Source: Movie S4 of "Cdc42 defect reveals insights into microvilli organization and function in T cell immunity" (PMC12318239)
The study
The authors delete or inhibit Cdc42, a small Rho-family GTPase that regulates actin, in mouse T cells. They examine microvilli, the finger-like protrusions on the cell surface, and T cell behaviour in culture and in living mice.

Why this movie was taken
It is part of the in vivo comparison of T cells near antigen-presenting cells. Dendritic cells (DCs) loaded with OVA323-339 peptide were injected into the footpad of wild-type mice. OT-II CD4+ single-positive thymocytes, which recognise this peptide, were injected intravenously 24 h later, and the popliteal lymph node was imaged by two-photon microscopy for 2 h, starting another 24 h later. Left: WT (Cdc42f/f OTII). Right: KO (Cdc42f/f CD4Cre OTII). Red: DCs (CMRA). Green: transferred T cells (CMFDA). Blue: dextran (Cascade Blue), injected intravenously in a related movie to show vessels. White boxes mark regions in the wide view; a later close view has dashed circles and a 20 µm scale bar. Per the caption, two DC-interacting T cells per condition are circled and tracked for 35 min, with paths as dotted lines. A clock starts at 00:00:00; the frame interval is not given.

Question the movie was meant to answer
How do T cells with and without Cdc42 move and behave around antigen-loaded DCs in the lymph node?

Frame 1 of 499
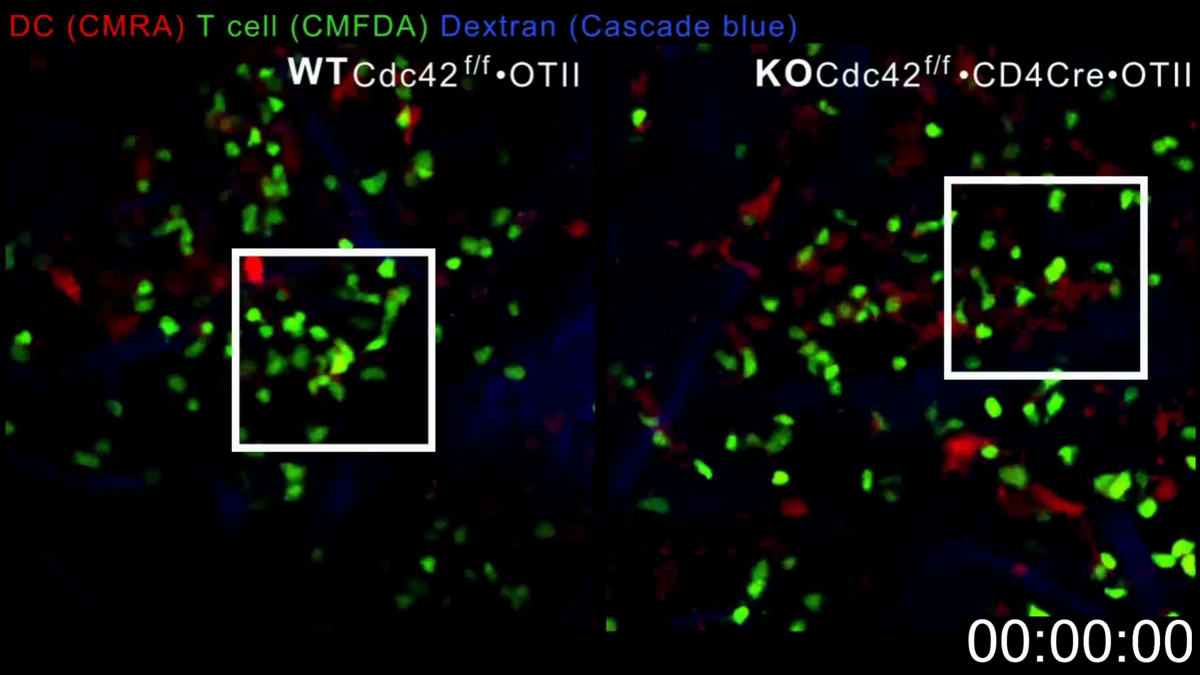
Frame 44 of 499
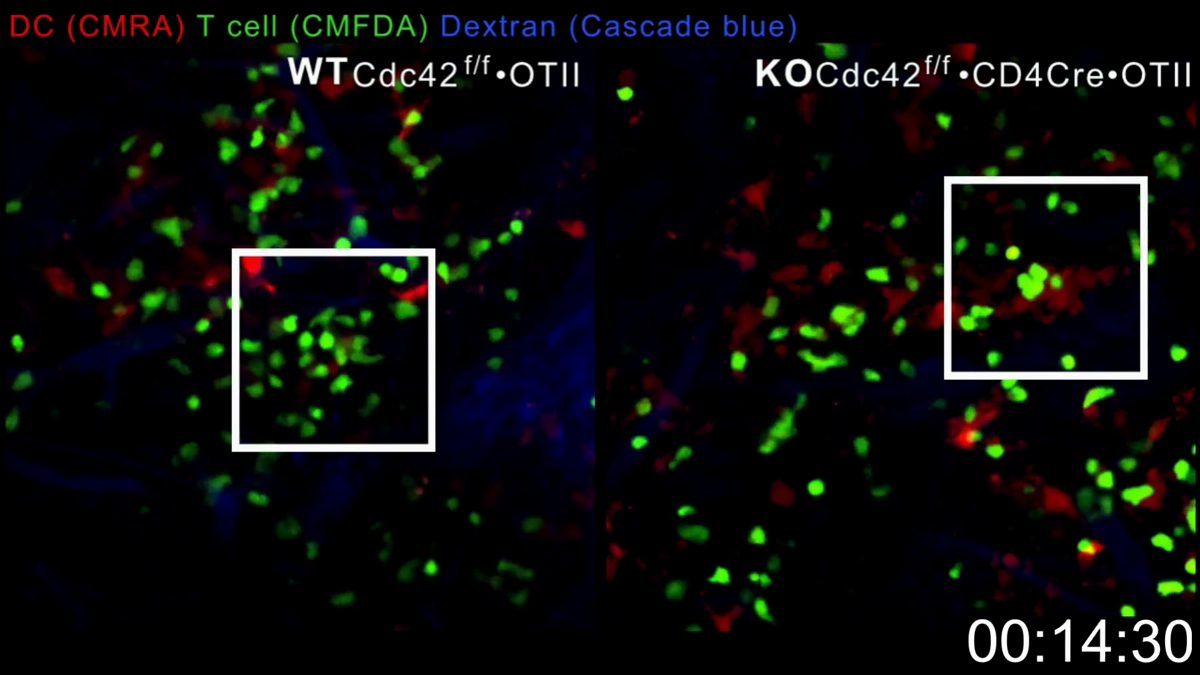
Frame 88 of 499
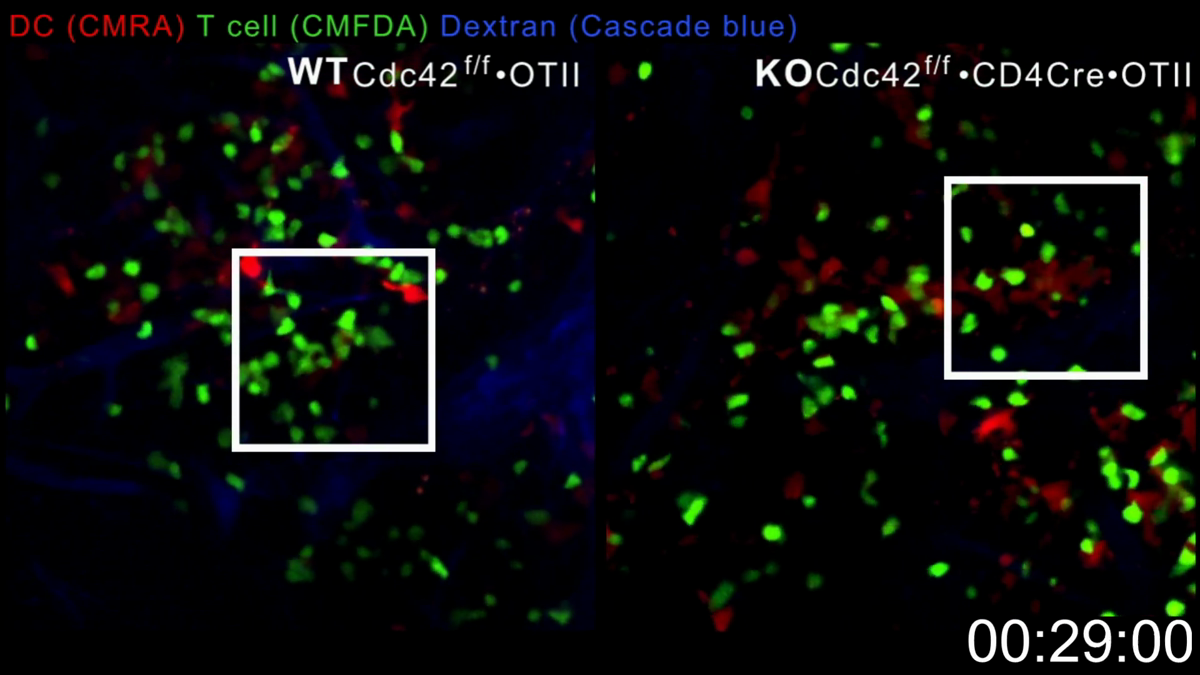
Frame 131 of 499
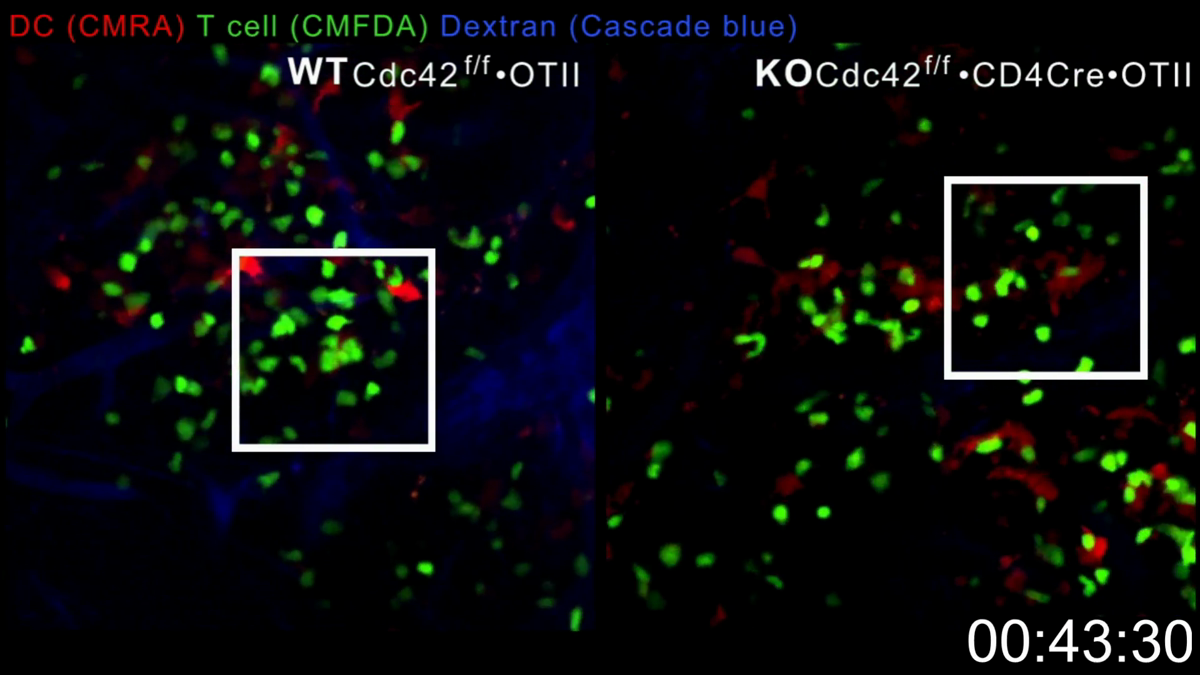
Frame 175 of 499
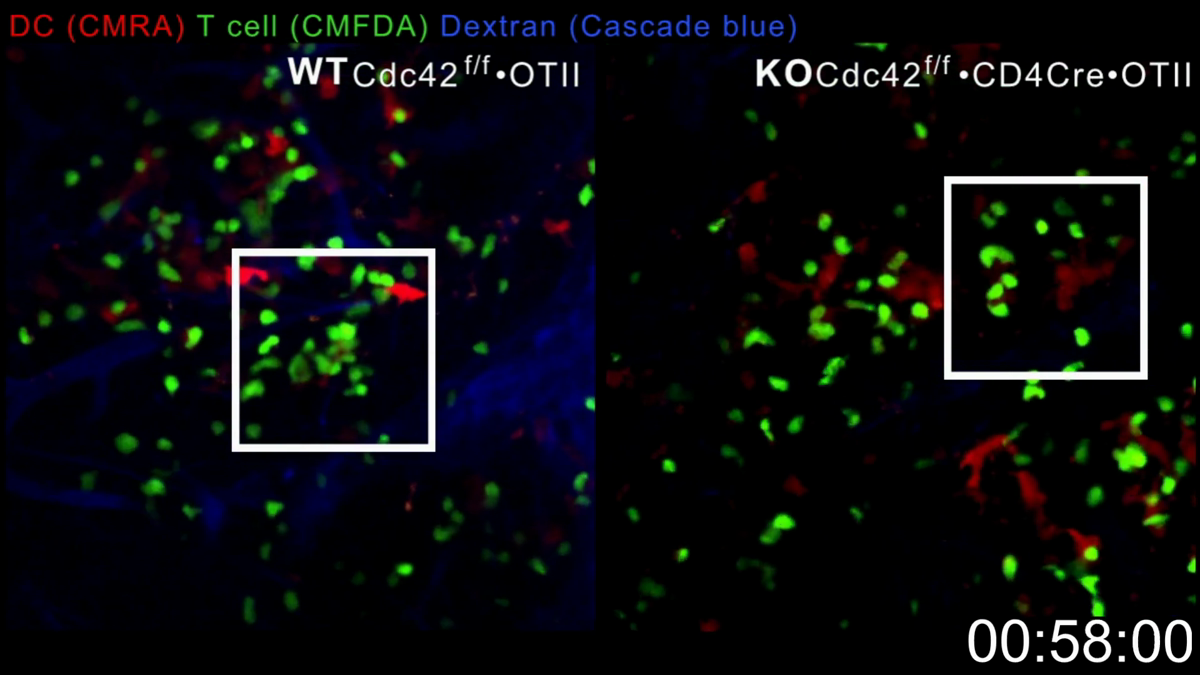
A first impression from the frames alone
T cells crowd on dim, spread DCs while the brightest DC bodies attract few. Frames: the WT bright DC at the box corner keeps its place for the whole hour with a largely bare body, while about eight WT T cells gather around the patchy dim DC signal a few cell diameters away. In the KO node the large cluster also forms on the dim, branching DC, while bright compact DCs below it mostly carry one or two cells. Known: spread dendrites give more contact surface, and labelled migrant DCs can pass antigen to resident DCs. Inference: CMRA brightness is a poor guide to attraction. Dim signal could mark spread mature DCs, dye or antigen passed to resident DCs, or simply greater depth. Bright compact DCs could be immature or dying. The notes treat dim and bright DCs as equivalent partners.

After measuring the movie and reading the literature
Dim dendritic cells are not generally T-cell magnets
In this lymph-node movie one faint dendritic cell sits in a T-cell crowd near a very bright, almost bare one, but across 93 dendritic-cell tracks in two fields brightness showed no link with T cells per unit of contact area, although a small effect or a special minority could be missed.

The decisive test, T cells per depth-corrected DC surface, cannot be run without z-stacks. Neither can tests of DC identity, antigen load or viability. There is one field per genotype, and Movie S3 replays it. What follows is two-dimensional.

The first reader saw T cells crowd faint, spread dendritic cells (DCs) while the brightest stayed bare. The WT example is real: about five T cells within 15 µm of the dim central DC, 1.6 around the bright corner DC, 2.9 around an average T cell, for the whole hour. The KO example is weaker: averaged over the hour its count resembles that of four brighter DCs, although by green area it exceeds the bright DC below it, most clearly near 12 minutes.

As a rule it fails in these fields. I subtracted T-cell light leaking into red and followed 41 WT and 52 KO DC tracks. Of the 12 brightest tracks, 9 had more T cells than their field's mean; of the 54 dimmest, 19 did. Per contact area, brightness and T-cell number were unrelated (rho +0.03 and -0.03), also after merging track fragments and allowing for local T-cell density.

Several results lean the other way. WT density is lower on the brightest class than the middle-dim class, with overlapping intervals. WT dim spread tracks exceed bright compact ones (p 0.044), but only two tracks are bright and compact; in KO, with 10 and 13 tracks, there is no difference (p 0.64). Sensitivity is limited: one extra T cell per dim DC would be detected, half a cell would be missed in WT, and a crowded minority of dim DCs would be missed in both.

T-cell number rises with DC size, as expected from more surface. Shape has no significant relation to density. Time-shifted T-cell positions give similar counts, so standing hot spots contribute, but that null also absorbs stable engagement. My explanation, a striking pair in a patchy field, is an inference (about 70%). Display matters too: Figure 7D draws the 'dim' KO DC strongly red.

The paper compares T-cell motion and engagement between genotypes; I found nothing on DC brightness in text, Figure 7, or the supplement. The nearest opened paper uses the same OT-II system and reports variability between fields. What survives is the weak form of the reader's inference: brightness was a poor guide to T-cell crowding in these two fields. No special dim DC class is shown.

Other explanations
1. Dim DCs, or a minority of them, attract more T cells per surface (about 12%). For: WT centre; WT class densities; WT shape test p 0.044 with 2 bright compact tracks. Against: no KO trend, rho near zero. A dim minority is not excluded (power 0.03-0.08).
2. Dim red is dye or antigen passed to resident DCs (about 5% as cause here). For: transfer from injected DCs is suggested in print. Needs a resident/injected reporter; cannot be run.
3. Dimness is depth (about 5% for the WT site). T cells at the dim site are brighter (176 vs 126), though crowded projections favour bright cells. Needs z-stacks; cannot be run.
4. Bright bare DCs are dying or immature (about 5%). For: the 2 WT bright compact tracks are nearly bare; no maturation step found in the BMDC passage. Against: most bright tracks are spread and carry T cells. Needs viability or MHC stain; cannot be run.
5. Bleed-through or display scaling contributes to 'dim' (about 50%, not exclusive). T cells show red at about 0.25 (WT) to 0.35 (KO) of green; Fig. 7D draws the KO DC strongly red. Against: red lies between T cells at the WT site.

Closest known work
PMC6682365 (opened, passages), nearest: OT-II T cells and OVA-peptide BMDCs in the popliteal node, counting stable conjugates, with large variability between fields. Same system; compares ICAM-deficient with WT DCs, not dye brightness or shape in the passages read.
PMC7259537 (opened, passages): OT-II clusters with labelled injected BMDCs; suggests antigen/MHC transfer to endogenous DCs.
PMC6579912 (opened, passages): states that DC dendrites enlarge the scanned region; model lets up to 11 T cells touch one DC. Consistent with the size trend.
PMC6743022 (opening only): peptide-MHC level sets contact dynamics.
Left as new: only a null relation with tracker brightness in one field per genotype.

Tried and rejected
Raw red thresholding (T cells bleed into red). Threshold 28, which missed dim DCs; lowered to 18. Two bleed-through factors gave a similar pattern. White box lines removed with Movie S3. Peak counts merge in dense clusters, so repeated as green area. About one frame in three is a duplicate, so every sixth was used. A check failed on syntax; a check is the rerun. My earlier statement that a moderate preference would have been seen was too strong and is withdrawn.

